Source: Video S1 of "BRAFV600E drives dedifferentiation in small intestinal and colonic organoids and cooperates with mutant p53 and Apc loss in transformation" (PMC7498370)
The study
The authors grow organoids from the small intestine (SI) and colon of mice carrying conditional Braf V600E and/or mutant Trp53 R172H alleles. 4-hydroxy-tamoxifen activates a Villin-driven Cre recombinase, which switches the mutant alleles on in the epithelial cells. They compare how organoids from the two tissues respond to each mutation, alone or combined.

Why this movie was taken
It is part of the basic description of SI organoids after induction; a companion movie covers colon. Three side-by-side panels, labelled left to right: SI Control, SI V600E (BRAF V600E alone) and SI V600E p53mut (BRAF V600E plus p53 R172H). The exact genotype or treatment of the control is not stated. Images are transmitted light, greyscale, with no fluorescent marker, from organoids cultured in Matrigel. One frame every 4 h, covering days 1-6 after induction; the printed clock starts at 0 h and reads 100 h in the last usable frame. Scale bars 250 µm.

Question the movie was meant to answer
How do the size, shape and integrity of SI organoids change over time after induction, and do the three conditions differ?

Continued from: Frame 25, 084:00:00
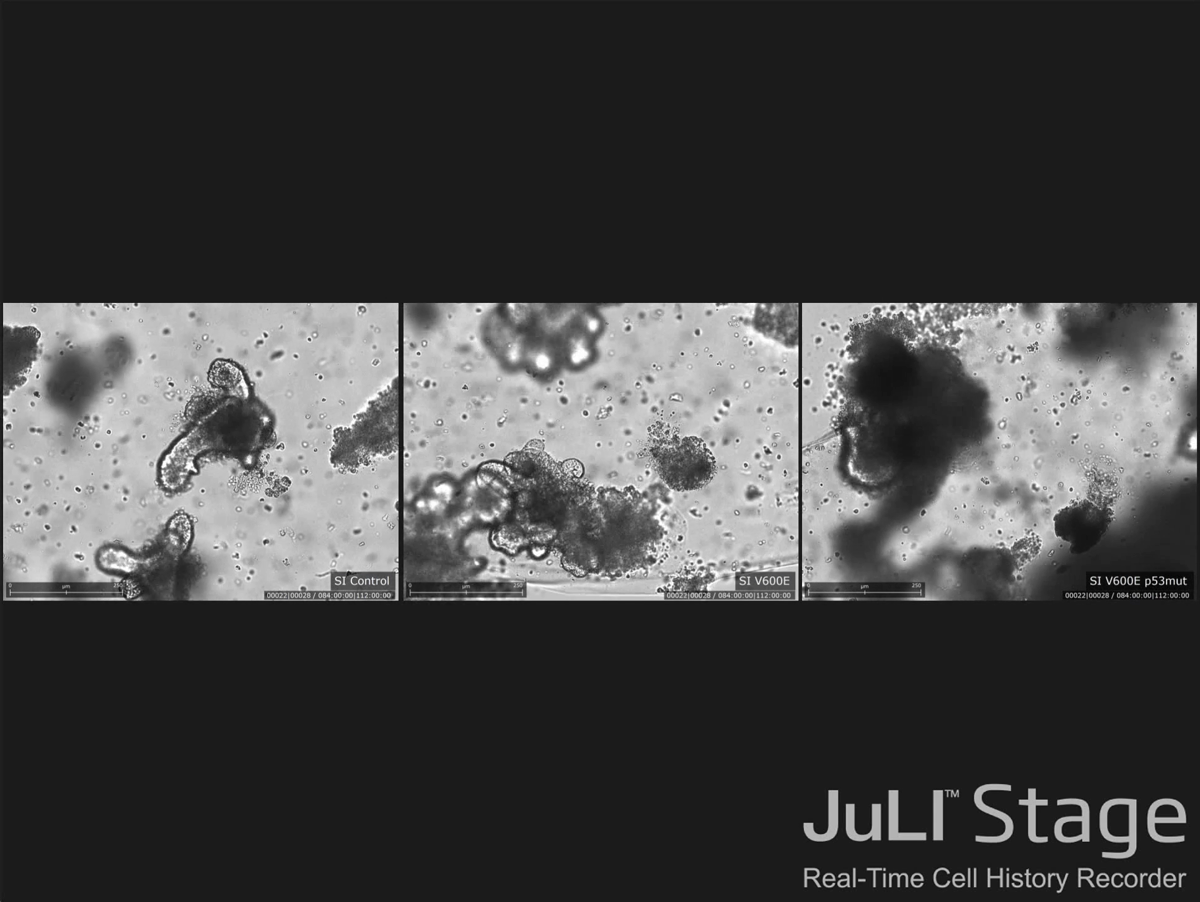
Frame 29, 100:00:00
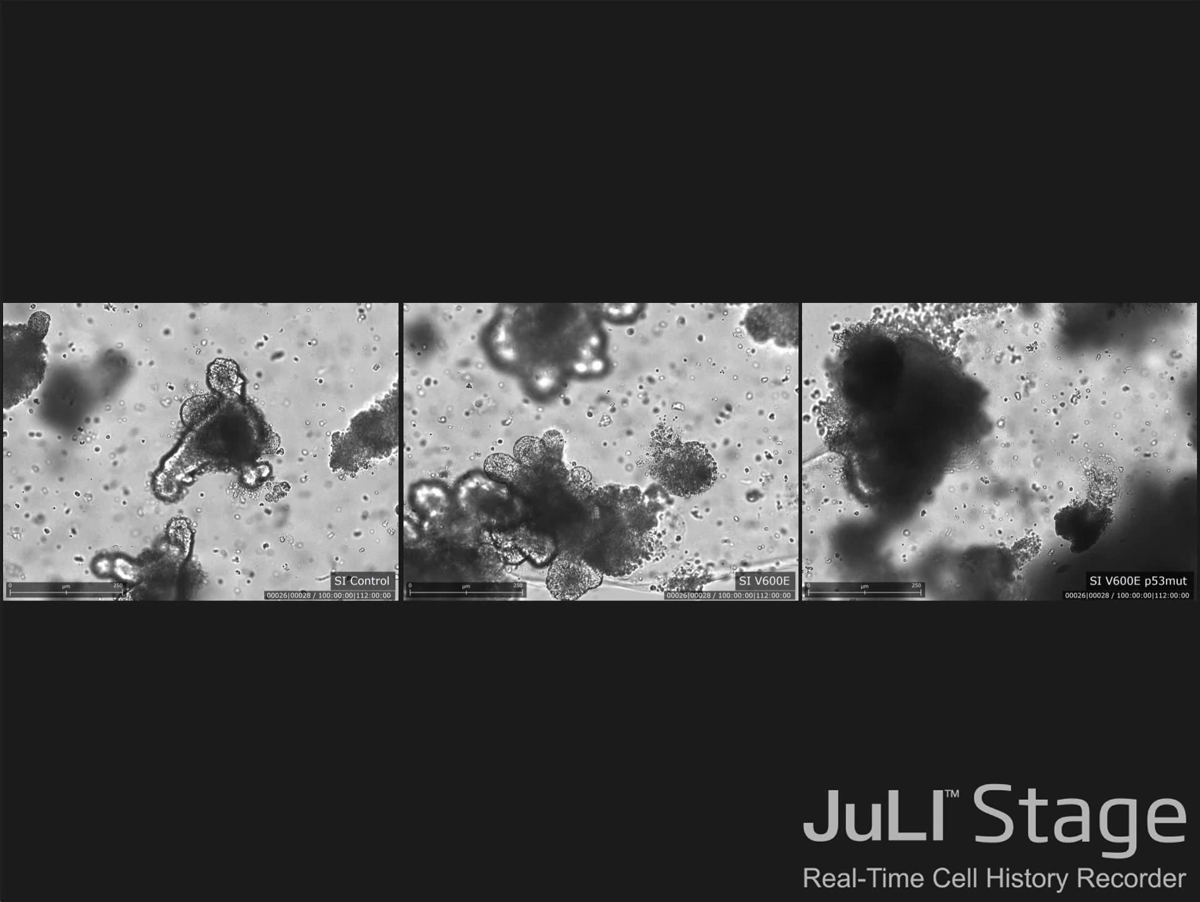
BRAF V600E epithelium is still making buds around a centre that fills with dark material. On the angular organoid, the buds seen at 84 h crowd into a cluster of round, granular-walled lobes. The low dome at its border with the granular clump swells into a nearly spherical lobe about 100 µm across by 96 h; whether it arises from the organoid or the clump is unclear. Local proliferation probably drives this, with shed or dying cells darkening the core. The rosette pushes its lobes farther out, and one bud subdivides, while the clear-lumened organoid carries large bright-rimmed lobes.

The control reshapes more modestly: its top bud straightens, the broad finger narrows, and a small clear knob near the old debris enlarges and becomes lobed. A dense clump at the field edge lengthens a rounded bud, so it too holds living epithelium.

The double mutant's left bulge shrinks to a thin, darkened remnant beside granular cells at the probable gel edge, consistent with breach and lumen loss, while the opaque ball stays unchanged. The main mass keeps its size but grows darker, which could mean more cells, debris or thickness. BRAF V600E thus budded most visibly and the double mutant lost the most bright-lumened lobes, but these few organoids started unequal and the mass lay at the gel edge, so genotype cannot be assigned as the cause.

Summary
Intestinal organoids grow as sealed epithelial sheets whose shape reflects the balance of proliferation, bending, fluid secretion and cell loss. At 0 h, all three cultures mix smooth-rimmed organoids with granular clumps, and the double mutant already contains a large multilobed mass. Control epithelium forms necked buds by 20 h. It then lengthens, merges and reshapes them, stays mostly smooth-rimmed and accumulates a dark core by 100 h, probably of shed cells.

BRAF V600E epithelium expands and buds together. One clear organoid's projected area grows about fourfold by 52 h, with a first bud at about 32 h and three knobs by 44 h. Its angular neighbour raises new buds from 72 h and carries a cluster of them around a dark centre by 100 h. Another granular V600E organoid turns opaque from 24 h.

The double-mutant mass grows by about a fifth in its first 24 h, then keeps much the same outline from about 32 h while darkening. Losses are local: a finger crosses the probable Matrigel edge and slumps by 20 h, a small organoid turns opaque at 24–32 h, and other bright lobes disappear at 48–64 h. The last left bulge frays at the edge from 76 h. Cell death is probable but unlabelled.

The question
Partly. Size, shape and integrity clearly change. Controls progress to persistent but reshaping buds (20, 52 and 100 h). BRAF V600E organoids enlarge and form the most lobes: from 20 to 52 h, the clear one grows about 2.1-fold in projected area against about 1.5-fold for the upper control. Double mutants lose the most clear lobes and rims (20, 52 and 100 h), although their main mass does not shrink.

The conditions therefore look different, but the movie cannot show that genotype causes this. Each panel follows only a few organoids, starting sizes are unequal, some tissue leaves focus or the field, and the double-mutant mass predates recording and lies at the gel edge. Disintegration also occurs in a control organoid and opaque conversion in BRAF V600E alone. Darkening need not mean death: in the companion colon movie, the double mutant grows into a large opaque body with a continuous scalloped rim. There is no p53-only panel to separate mutant p53's contribution.

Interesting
1. One BRAF V600E organoid inflates and buds at the same time. In normal organoids, lumen volume falls at the onset of budding and early inflation impairs it (PMC11999871), so V600E crypts may have unusually strong bending forces or proliferation. The growth and buds are clear, but projected area is not lumen volume and the organoid is defocused. Image it in three dimensions with myosin, Lgr5 and ERK reporters, and block MEK or fluid secretion.

2. The small double-mutant organoid darkens from 24 h and loses its rim at 28–32 h, then a plume of loose cells grows from 40 h. A BRAF V600E organoid turns opaque at a similar time while swelling from roughly 0.009 to 0.015 mm². A shared ERK-driven barrier failure is possible, and transgenic BRAF V600E disintegrates organoids elsewhere (PMC6606648), but the cause here is a guess. Image luminal dextran and caspase-3 or propidium iodide every few minutes, with and without MEK inhibitor.

3. Several double-mutant losses occur where tissue meets the probable Matrigel edge: the finger, the upper-left lobe and the left bulge. Loss of gel support may explain them better than genotype. I am fairly confident of the location, less of the cause, because the small ball changed away from that edge. Embed matched organoids centrally and at the edge, or overlay fresh gel, and compare survival.

